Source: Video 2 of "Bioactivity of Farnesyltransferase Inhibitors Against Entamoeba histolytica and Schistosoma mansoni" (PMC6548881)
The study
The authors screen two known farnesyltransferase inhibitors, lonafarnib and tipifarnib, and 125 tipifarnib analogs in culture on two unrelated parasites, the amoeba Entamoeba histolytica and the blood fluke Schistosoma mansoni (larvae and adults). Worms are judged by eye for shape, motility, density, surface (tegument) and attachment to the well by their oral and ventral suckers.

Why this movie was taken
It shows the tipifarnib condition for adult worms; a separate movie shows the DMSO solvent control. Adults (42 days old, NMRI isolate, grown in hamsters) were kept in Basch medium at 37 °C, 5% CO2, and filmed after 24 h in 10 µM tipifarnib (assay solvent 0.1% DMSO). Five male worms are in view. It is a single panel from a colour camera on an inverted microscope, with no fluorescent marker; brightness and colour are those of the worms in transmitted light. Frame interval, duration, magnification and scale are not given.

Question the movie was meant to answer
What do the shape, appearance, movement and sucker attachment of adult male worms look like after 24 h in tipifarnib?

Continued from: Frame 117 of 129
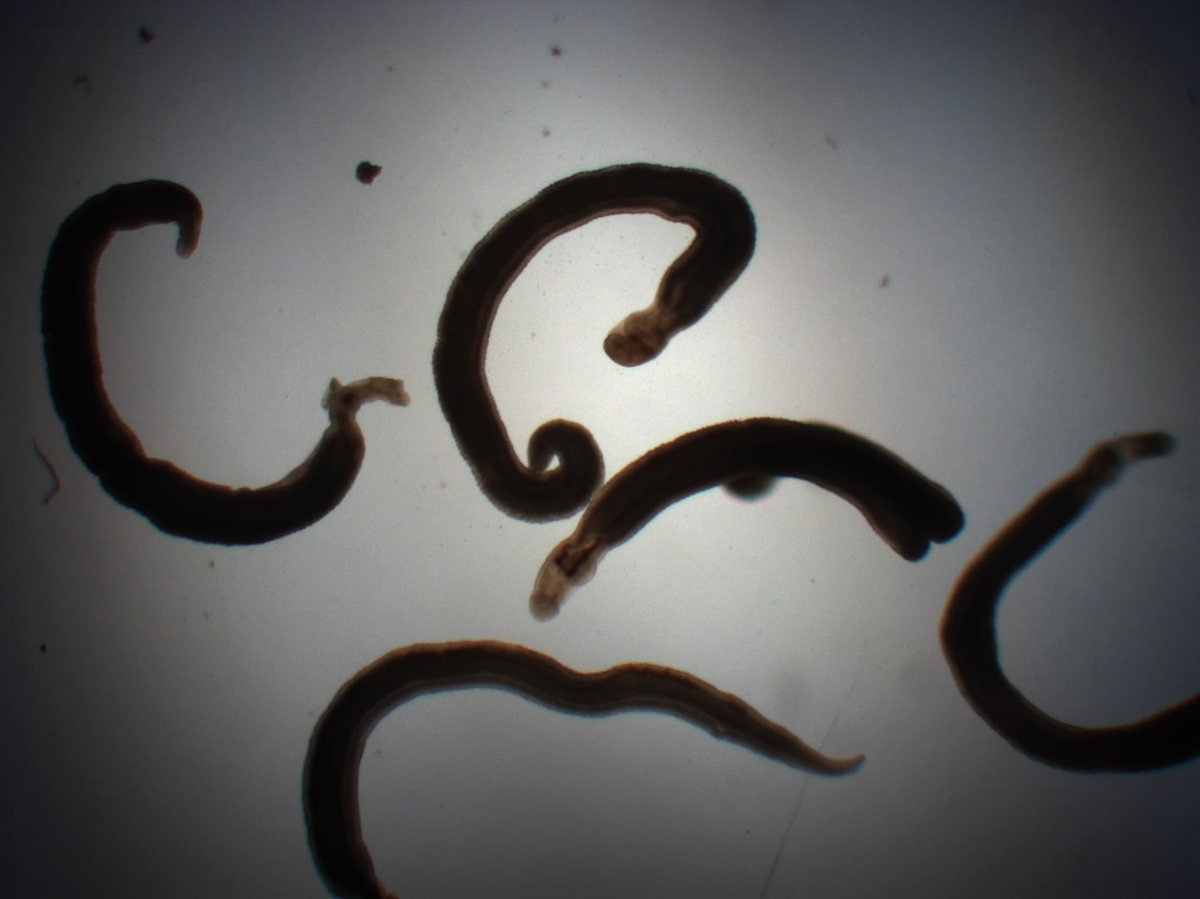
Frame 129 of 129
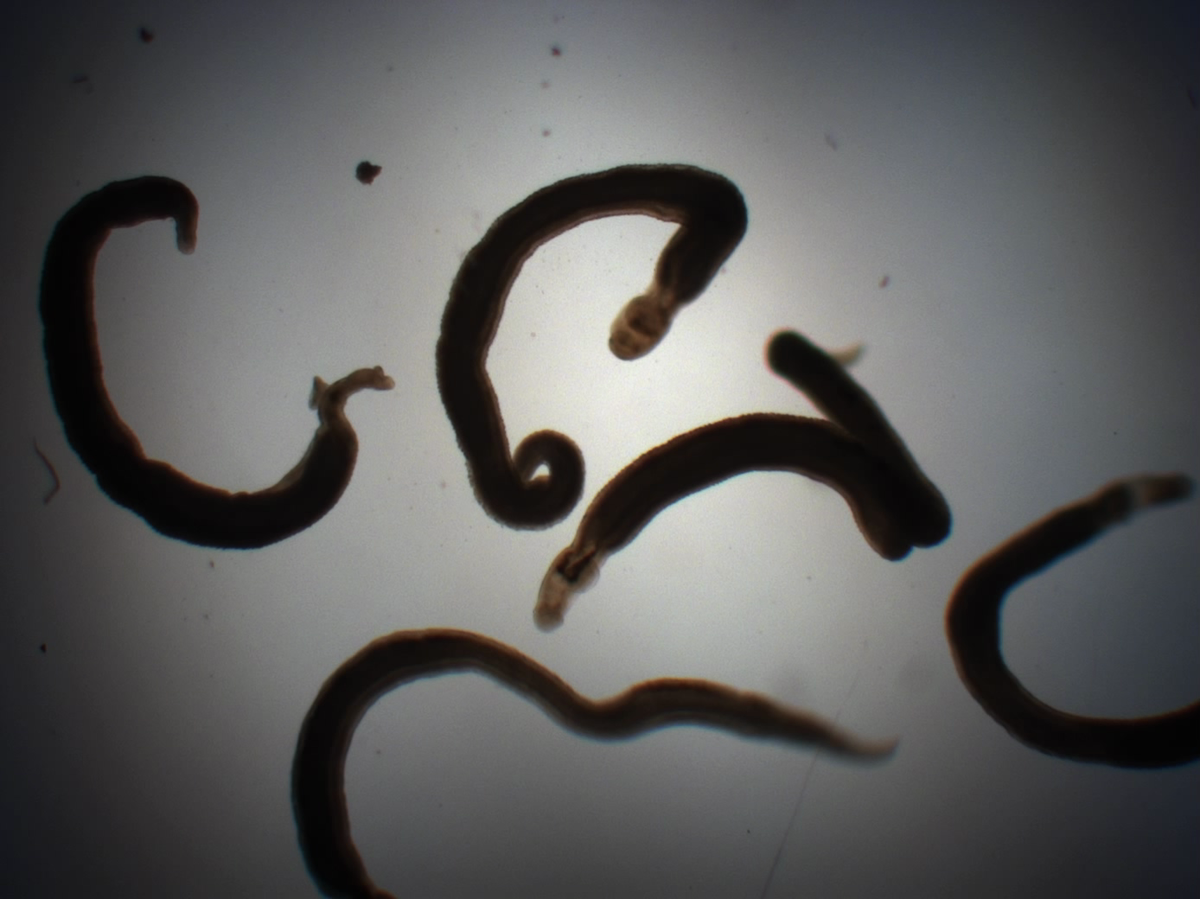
The V-shaped worm opens its hinge from the rear while its front half rests. The rear end first pushes further out on the inner side of the arched trunk, tail curled, then slips back behind it, quickly emerges on the outer side and swings steadily away, showing a pale tail tip. Longitudinal muscle on the hinge's inner flank probably relaxes as the opposite flank shortens. Its blur suggests it is held above or below the focused trunk. The forebody and forked gut mark barely move despite this swing, which again allows grip, but friction could suffice.

The coiled worm tilts its blunt head and reveals paler areas divided by dark bands, possibly sucker tissue, while its tail spiral persists. The lowest worm sharpens its mid-body bend late as its tail blurs, and the rightmost worm shifts outward, returns and bends again.

All five worms have moved during the movie and keep outlines without gross tegument breakdown, yet none has shown a sustained sucker hold. DMSO males keep their heads in place, one of them clearly by its ventral sucker, and one stretches far longer and paler than any worm here. Tipifarnib worms therefore look weaker in grip and extension, though each condition is a single short film.

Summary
Adult male blood flukes move by bending and lengthening a muscular body and gripping with two suckers. Here the muscles clearly worked after 24 h in tipifarnib, but no lasting sucker hold or large extension appeared. Elapsed time is unknown, so frame numbers stand in for times. By frame 17 several worms bent and relaxed. By frame 31 the leftmost worm had abruptly straightened, and it soon returned to its C. The lowest worm stretched by frame 39, its trunk about a quarter thinner and paler, then shortened and darkened by frame 53, probably as circular and longitudinal muscle dominated in turn. The coiled worm swept its tail through its own loop before frame 67, swung its head round by frame 68, sprang open by frame 94 and was bent again by 96. The V-shaped worm extended its forebody by frame 74 and moved its rear separately through frame 88. The rightmost worm repeatedly tightened and opened its U. Bouts of activity alternated with rest until frame 129. The leftmost worm ended about two body widths outward, partly through probable pushing by its neighbour.

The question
All five males stay alive, elongated and dark, curled or folded, without gross tegument blistering or peeling (frames 1 to 129); finer surface damage cannot be excluded. Set beside the DMSO movie, three differences stand out. First, grip: one control male presses its ventral sucker flat to the well and keeps it within about half a body width while its trunk swings right round it, and the other controls' heads also stay in place. Here the leftmost worm's ventral sucker jumps more than two body widths at frame 31 and often juts sideways (frames 1, 53, 129), and the coiled worm's head swings about five at frame 94. The V-shaped worm's steadier head in frames 112 and 129 leaves brief grip possible. Second, extension: the most active control stretches and thins until its rear half is translucent, whereas treated trunks stay mostly opaque. Third, vigour: about 16% of the treated worms' silhouette area changes per frame step against about 45% in the control, comparable only if both films share a frame interval. Lack of crawling does not separate them, since controls do not travel either, and one control is dark and fairly still. Tipifarnib worms thus look weaker in grip, reach and vigour, but this rests on five worms against three in single films.

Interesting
First, the V-shaped worm keeps a sharp hinge at about the same mid-body level while its angle changes (frames 1, 53, 74, 129). A control male also kinks sharply at mid-body, but straightens completely between kinks; this hinge never straightens. It could mean local contracture, a damaged segment or a favoured posture. I am confident of the hinge but not its cause. Phalloidin staining and longer filming of treated and control worms would help.

Second, the coiled worm's tail spiral usually persists while its trunk opens and closes (frames 74, 94, 129), suggesting separate tail tone. It did unroll before frames 17 and 53, so fixed contracture is unlikely, and one control male also starts out looped. In other work, raising cAMP with forskolin made adult worms coil, but also hyperactive (PMC3542114), whereas silencing a serotonin receptor made worms hypoactive (PMC13642640). The mix of coiling and low vigour here matches neither alone; serotonin or a protein kinase A blocker could test nervous control.

Third, forebodies differ: the coiled worm's is short and blunt, the leftmost's slender (frames 53, 129). The anchored control male both shortens and extends its forebody around its fixed ventral sucker. Held forebody contraction might spoil sucker placement, though viewing angle contributes and confidence is low. Side-view filming and a detachment-force assay, with DMSO controls and washout, could relate forebody shape to grip.

